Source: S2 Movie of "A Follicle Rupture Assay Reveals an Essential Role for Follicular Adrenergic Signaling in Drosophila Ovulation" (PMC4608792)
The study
The authors isolate mature (stage-14) egg chambers from fly ovaries, each an oocyte surrounded by one layer of follicle cells, and culture them without oviduct or ovarian muscle sheath. They test how octopamine, the insect counterpart of norepinephrine, acts on the follicle cells.

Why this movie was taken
To monitor intracellular calcium in follicle cells during octopamine treatment (20 µM). R47A04-Gal4 drives the calcium sensor GCaMP5G in mature follicle cells (greyscale, brighter when calcium rises). A single field holds ten separate follicles, viewed with a fluorescence stereoscope. The dorsal appendages are at the anterior end of each follicle; the opposite end is posterior. Frames are 5 s apart; the printed clock runs from -0.25 to 22.00 min. Time zero is probably octopamine addition, but a related figure sets its zero 15 s before addition, so this is not certain. No scale bar is shown.

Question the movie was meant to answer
Does the calcium signal in follicle cells change after octopamine is added, and if so when, where, and is it alike in all follicles?

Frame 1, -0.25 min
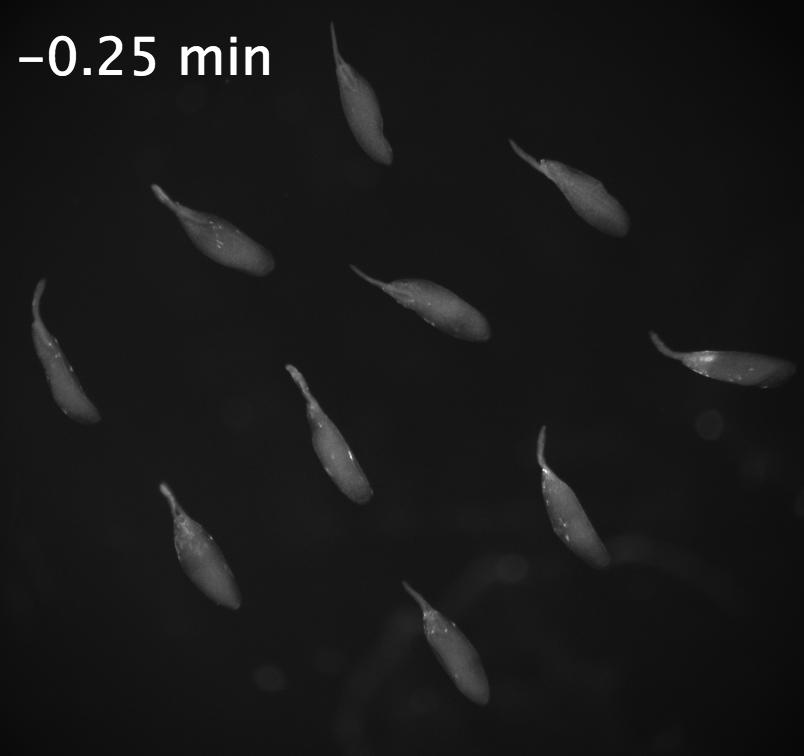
Each of these ten mature follicles is a finished oocyte in its eggshell, still wrapped in a single layer of follicle cells, and none shows a layer-wide calcium signal. In the fly, octopamine-releasing neurons supply the reproductive tract, and ovulation requires the follicle cells to break open at the posterior end so that the oocyte can leave and the empty layer stays behind. Other work shows that these cells carry the octopamine receptor Oamb, which raises intracellular calcium, and that the protease Mmp2 acts in posterior follicle cells to open the layer (PMC5768419). With muscle sheath, oviduct and nerves removed, any calcium response to added octopamine should arise in the follicles themselves.

GCaMP5G is dim and fairly even from anterior to posterior in most follicles, which fits low resting calcium, although yolk and eggshell autofluorescence probably add to this glow. Scattered bright specks, and a brighter patch near the anterior end of one follicle, may be single cells with high calcium, perhaps damaged during isolation, or debris; one frame cannot decide. That same follicle has a dimmer posterior tip behind an oblique edge, and several others have dented or concave flanks, as expected of mature oocytes, which are dehydrated in the ovary (PMC8331238). No oocyte emerges from its layer. The follicles already differ, so each is best compared with its own baseline.

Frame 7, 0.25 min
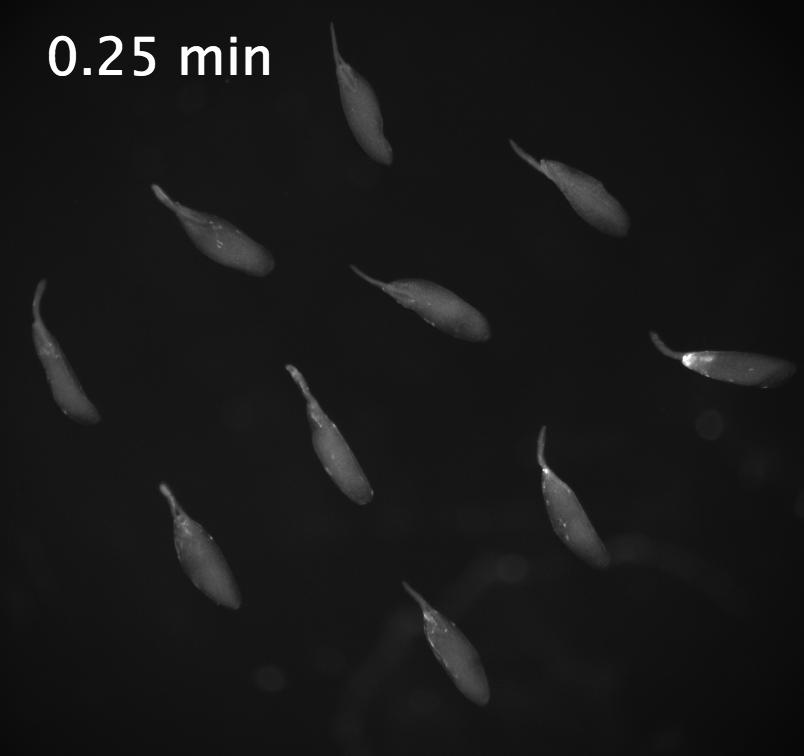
Calcium has surged in the anterior follicle cells of one follicle, the one that already had a bright anterior patch, while the other nine show no comparable rise. GCaMP5G starts to climb where the dorsal appendages join the body at about 0.17 min and is much brighter there by 0.25 min, whereas the cells farther back stay near baseline. Such a fast, local rise probably reflects calcium release from internal stores or entry across the membrane, since new protein could not build up within seconds.

The cause is unlikely to be fluid disturbance, because the follicles have kept their places since the first frame and the medium looks still. These cells were also active before time zero, so spontaneous or damage-related signalling fits at least as well as added octopamine acting through Oamb. Traces of octopamine released during isolation are another possibility, suggested by other work on sensitized follicles (PMC5768419).

Some specks, such as the one on the flank of the lower central follicle, faded within about 10 s while that follicle stayed still, so they are brief calcium spikes in single cells rather than debris. No posterior end has responded yet, and no oocyte emerges.

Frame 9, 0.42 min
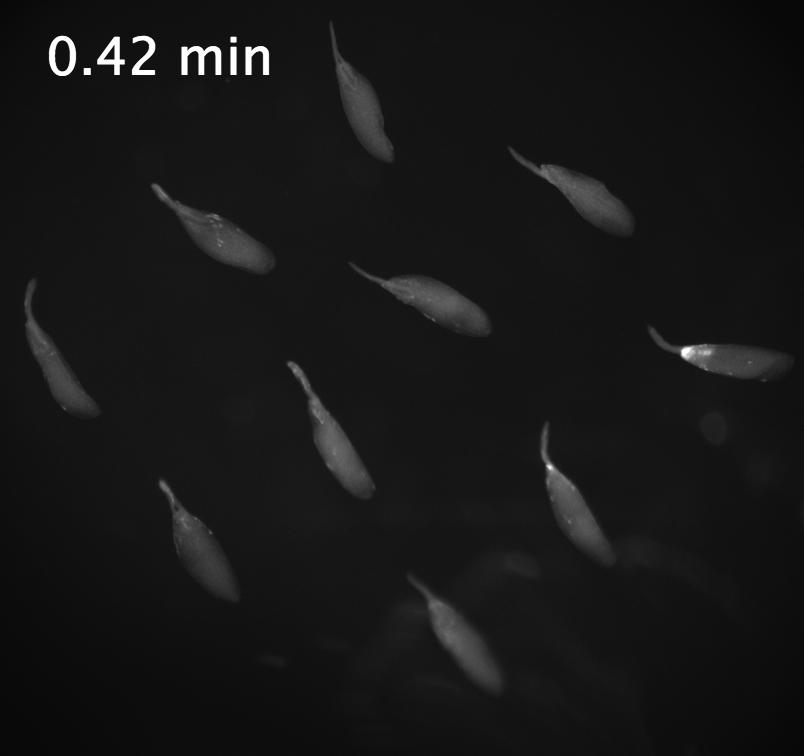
Calcium stays high in the anterior follicle cells of the one active follicle, but the rise has not travelled along the layer. About 15 s after it began, GCaMP5G is still bright where the appendages join the body, and the cells farther back remain near baseline. Follicle cells in younger egg chambers are coupled by gap junctions, so a freely relayed signal might have spread by now. The confinement suggests weak coupling or a local trigger, such as damage.

The other nine follicles show no clear rise, and no posterior end has responded or opened. All the follicles now shift together for the first time, starting at 0.33 min and most strongly around the lowest follicle, which probably marks the addition of fluid. If so, the anterior surge began before octopamine arrived, and the drug may still be mixing, so an absent response says little yet. The lowest follicle loses its specks because it blurs, so those specks cannot be read as calcium changes; the flank spike seen earlier in the still central follicle is not affected.

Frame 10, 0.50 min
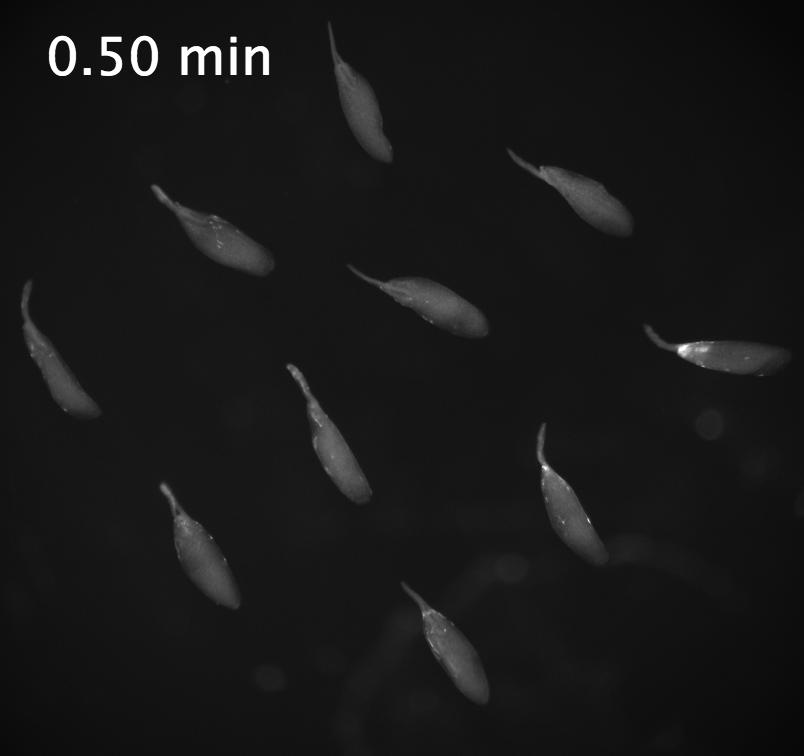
The follicle cells show no new calcium response that stands apart from movement. The one active follicle keeps its GCaMP5G signal at the anterior end, about 20 s after the rise began. The bright area looks narrower, but that follicle has also shifted and may have rolled, so calcium may be starting to fall or the active cells may simply be turning out of view.

The lowest follicle sharpens and its anterior and flank specks reappear. This supports focus or rotation, rather than calcium spikes, as the reason they vanished. The brighter flank specks on the follicle below the active one need the same caution, because it has moved too.

Across the other nine follicles the layer as a whole stays near baseline, and no posterior end brightens or opens. The medium still seems to be moving, so octopamine may not yet have reached all follicles evenly, or the pathway from receptor to calcium may need longer.

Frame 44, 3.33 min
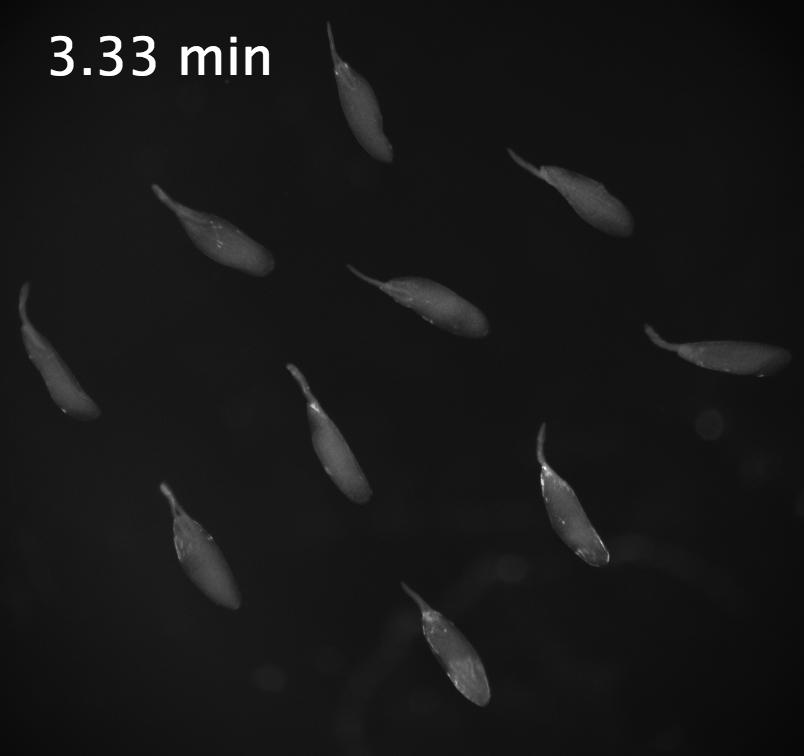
Posterior follicle cells have now raised their calcium in two of the ten follicles, the first response at the end where the layer must open. In the lowest follicle GCaMP5G brightens patchily across much of the posterior half, and in its neighbour it outlines the posterior flank and tip. Both posterior ends were still near baseline at 2.83 min, so the rise took under 30 s. That suits octopamine signalling through Oamb, although the movie does not test the receptor. The delay may reflect slow mixing or a slow build-up to threshold.

Before this, anterior and flank cells in these two follicles flashed briefly, without a visible wave running back to the posterior, so the posterior cells probably fired on their own. The first active follicle's anterior signal was gone by 2.42 min with little movement, so calcium truly fell there, and I was too quick to put such changes down to rotation. The other follicles show at most small local spots, and no layer has visibly opened.

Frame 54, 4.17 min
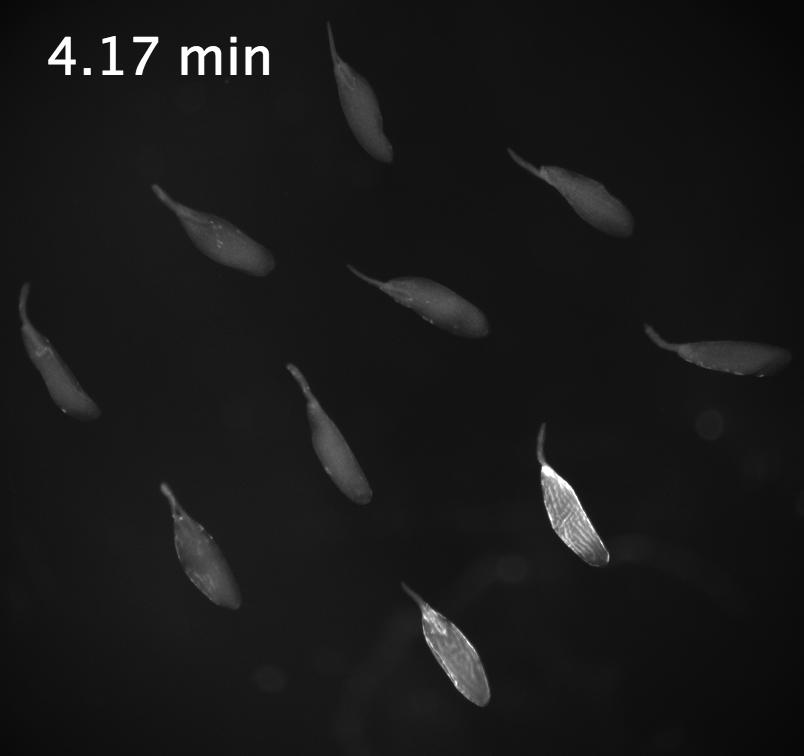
Calcium elevation has swept from posterior to anterior in the two responding follicles, recruiting almost the whole visible layer. In the lowest follicle's neighbour, GCaMP5G fills the posterior third at 3.50 min, has a sharp front near mid-body at 3.58 min and reaches the anterior by about 3.92 min; the lowest follicle fills in the same direction over about a minute. Taking the usual egg length of about 0.5 mm, the fronts move at roughly 6-10 µm/s, within the range of calcium waves relayed between cells by IP3 or calcium through gap junctions, or by a secreted signal. A graded sensitivity to octopamine, highest posteriorly, could also produce this sequence.

Posterior cells stay bright behind the front, so calcium is sustained rather than a brief spike. My earlier suggestion of weak coupling was too general: small anterior flashes stay local, but the layer can carry or coordinate a large response. The transverse bands may be folds or rows of cells with unequal calcium.

A third follicle shows faint posterior streaks, perhaps an onset. The rest show only local spots, and no layer has visibly opened.

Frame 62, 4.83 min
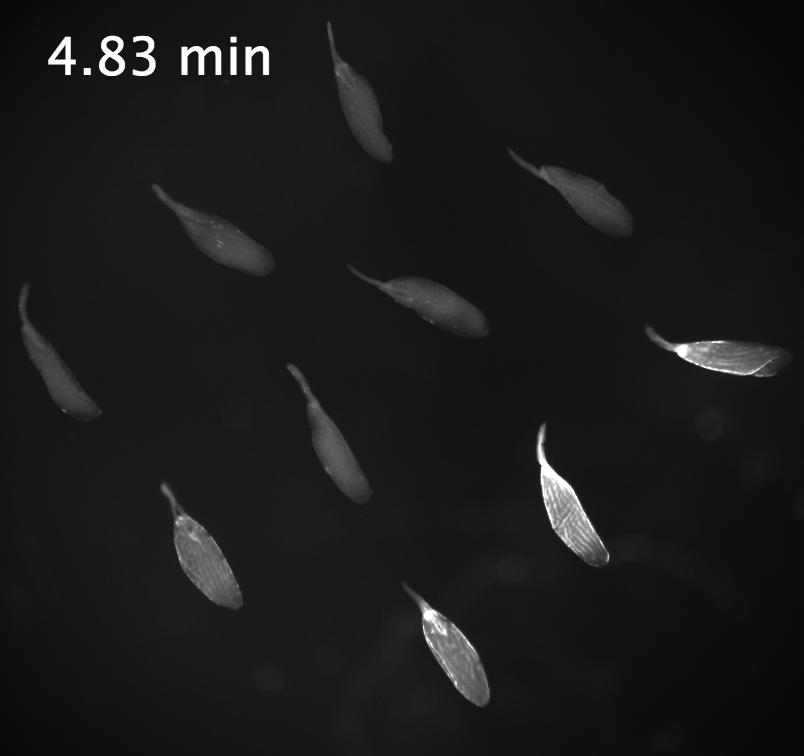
Calcium elevation has now engaged the follicle layer in four of the ten follicles, so the response is shared but staggered. In the third responder, on the side of the group nearest the first, GCaMP5G brightens in mid-body and flank patches at 4.25 min and reaches the appendage base by 4.42 min, while the posterior tip stays dim. A strict posterior start is therefore not universal. The dim tip and its oblique edge were already there before any response, so they do not mark an opening. The edge is probably a dent or fold in the shell that the responding cells now outline, although missing cells at the tip cannot be excluded.

The follicle with faint posterior streaks was indeed starting: its posterior half rises almost together at about 4.25 min and the signal reaches the anterior over the next 30-45 s, about as fast as in the first two but more weakly. The first two stay bright, supporting sustained calcium, and in one the signal extends along the appendages, probably in their covering cells.

Local spots in two other follicles fade within seconds, so small flashes need not trigger the whole layer. The stagger probably reflects uneven octopamine arrival or follicle maturity.

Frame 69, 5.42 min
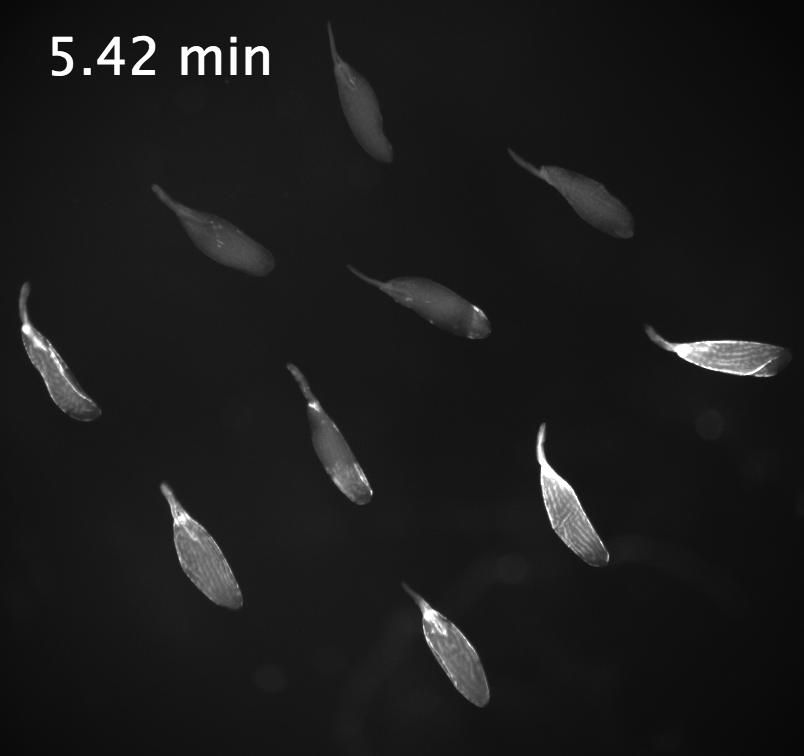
The calcium response has recruited three more follicles, so seven of ten are now engaged, and their follicle cells start it in different places. In the follicle at the outer edge beside the fourth responder, GCaMP5G appears in anterior and flank patches by 5.25 min and covers nearly the whole visible layer by 5.42 min, the posterior tip filling last. One central follicle lights at both ends while its middle stays dim, and the other raises calcium in a sharply bounded posterior cap within about 5 s. Separate starting sites argue against one fixed pacemaker; cells near threshold probably fire first and recruit neighbours.

Recruitment runs broadly across the group, away from the lowest follicle, and the three silent follicles lie on the far side. That favours gradual octopamine arrival from one side. Distance is not everything: the edge follicle is at least as far from the first responders as the silent ones, so maturity or sensitivity could still contribute. Earlier responders stay bright, and the fourth strengthens around its appendage base. The third's dim tip keeps its boundary, so no opening is visible there.

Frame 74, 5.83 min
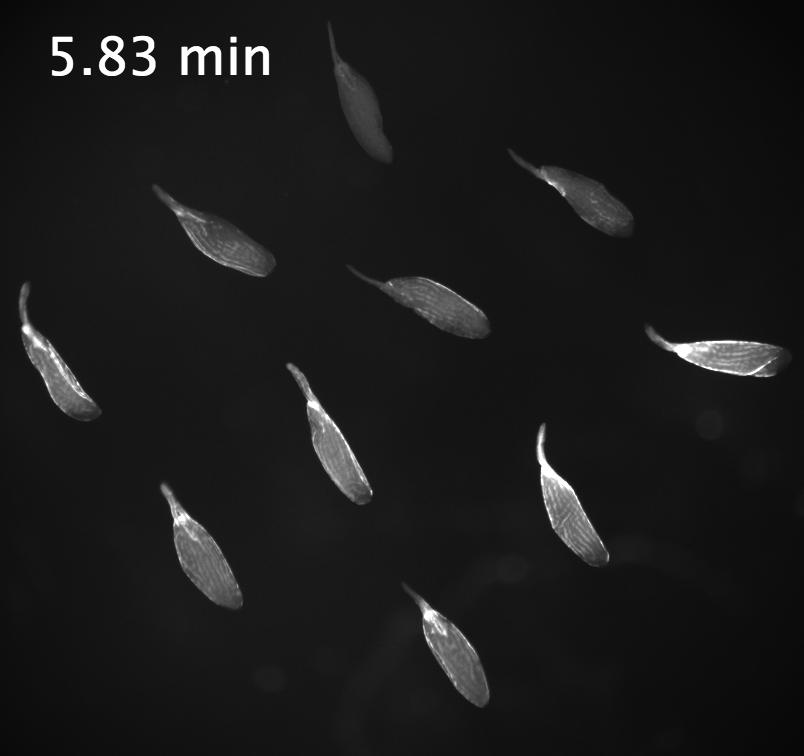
Nine of the ten follicles are now engaged, as calcium rises in two of the three that were silent. In the one on the outer side, GCaMP5G brightens at the appendage base by 5.67 min, in scattered patches by 5.75 min and over most of the visible layer by 5.83 min. The other shows an anterior spot, then weak patches farther back. The only silent follicle sits at the far end of the group from the lowest one, which still fits octopamine arriving gradually from that side.

The central follicle with the posterior cap shows two modes of recruitment. Its sharp front advances at roughly 10-13 µm/s, assuming a 0.5 mm egg, consistent with cell-to-cell relay. Anterior patches then appear ahead of it, and the remaining layer fills within about 5-10 s, so many cells were probably already near threshold. Its central neighbour fills its dim middle by about 5.67 min.

Earlier responders stay bright, supporting sustained calcium; a small drop at 5.67 min affects the whole field at once and is not a calcium change. No layer has visibly opened.

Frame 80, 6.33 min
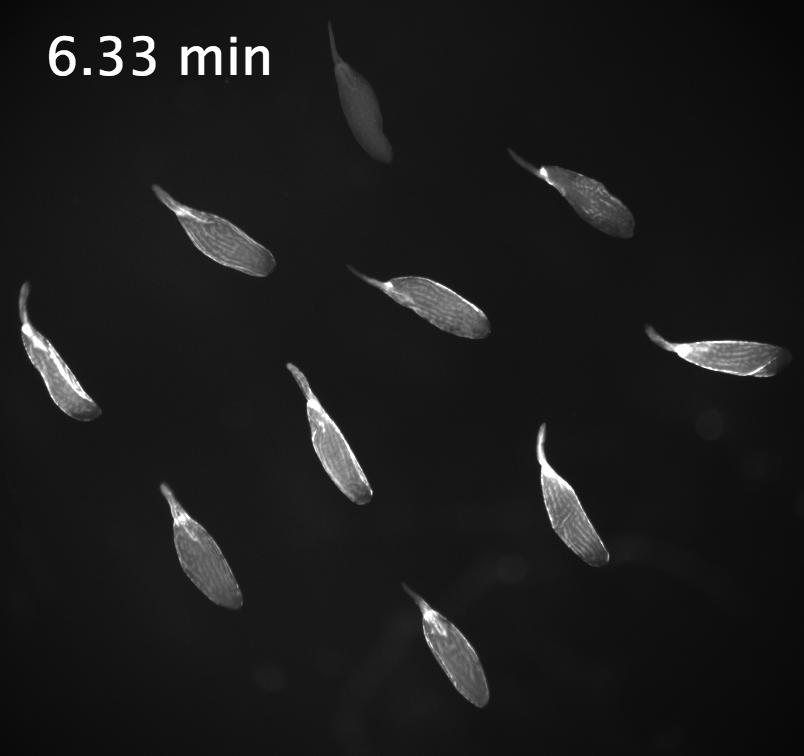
Follicle cells that lagged are now catching up, so calcium elevation becomes nearly layer-wide in most of the engaged follicles. In the recently recruited follicle on the outer side, the dim flank fills by about 6.3 min, leaving GCaMP5G raised across the visible layer. In the fainter central follicle, cells at the appendage base brighten strongly only between 5.92 and 6.08 min, after the body was already active, so anterior cells are among its last strong responders.

The weakest responder behaves differently: its anterior cells brighten by about 6.08 min, while small flank and body patches change within seconds without forming a coherent front. Its cells are probably firing separately, below the level needed to recruit the whole layer.

Earlier responders stay bright, so their calcium remains sustained for now. In the last follicle, a few cells beside the appendage base flash for about 10 s near 5.92 min, but the rest of the layer stays at baseline. Its cells therefore carry a working sensor and can raise calcium, so late octopamine arrival or lower sensitivity explains the missing layer-wide response better than low sensor expression. No layer has visibly opened.

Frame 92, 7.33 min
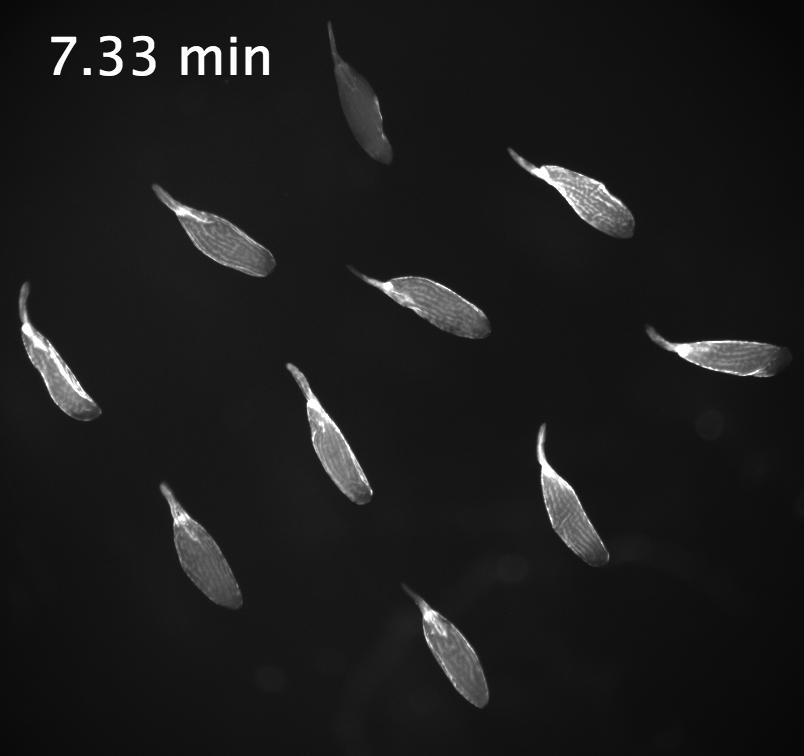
The slowest of the engaged follicles has crossed from scattered firing to a layer-wide calcium rise, and the last silent follicle is now starting. In the slow one, cells at the appendage base were already bright; GCaMP5G then climbs over the body almost everywhere at once between about 6.3 and 6.75 min, with only the extreme posterior tip lagging until about 6.83 min. No front crosses the body in either direction, unlike the first two responders. My earlier reading that its cells sat below the recruiting level held only briefly: the separate flashes were probably a build-up, with cells nearing threshold before rising together.

In the last follicle, a small flank spot appears near the posterior at 7.17 min, and by 7.33 min the posterior half of that flank is lit while the rest stays dim. This onset, nearly four minutes behind the first, fits late octopamine arrival or lower sensitivity. The other follicles remain bright, one for nearly four minutes, yet no layer has visibly opened.

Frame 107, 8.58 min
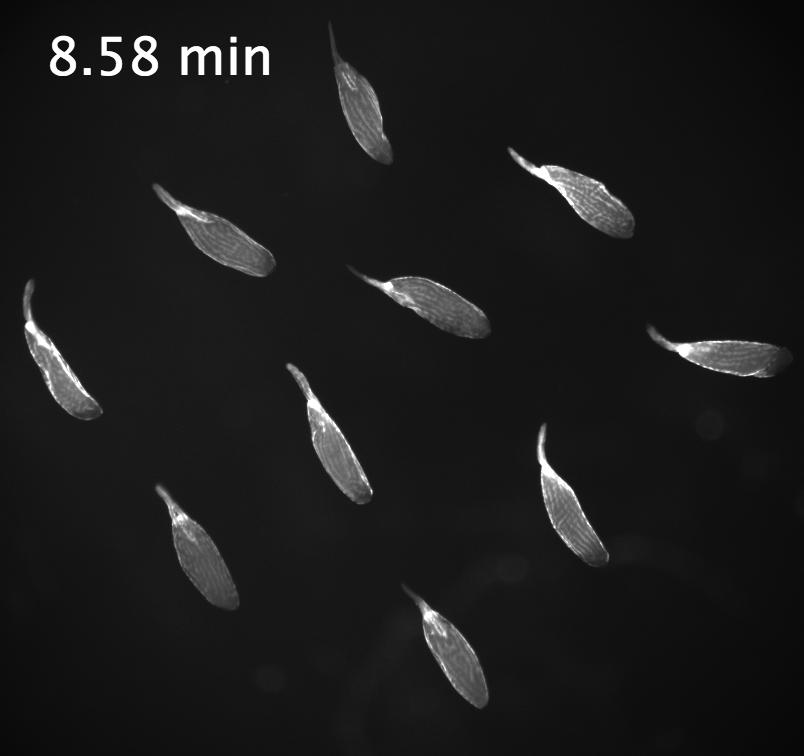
The last follicle's cells have now raised calcium across nearly their whole visible layer, so all ten follicles have responded. Its signal spreads along the posterior flank, and by 7.50 min separate patches glow on the posterior body, the flank and beside the appendages. The posterior patch then extends forward with a fairly clear edge until it meets the others, and most of the layer is covered by 8.17 min. The layer thus combines separate starts with local spread, probably by cells near threshold recruiting neighbours. This nearly rules out damage or missing sensor as reasons for its earlier silence; late octopamine arrival or slower sensitivity remains likely.

GCaMP5G stays raised in the other nine follicles, for about five minutes in the first two, which suggests continuing calcium entry or release rather than one store discharge. One outer follicle gradually turns or changes shape at its concave flank, so its changing flank signal need not be a calcium change. The third responder's dim tip has not enlarged, and no layer has visibly opened; the steps downstream of calcium, probably including Mmp2 activity, must take longer.

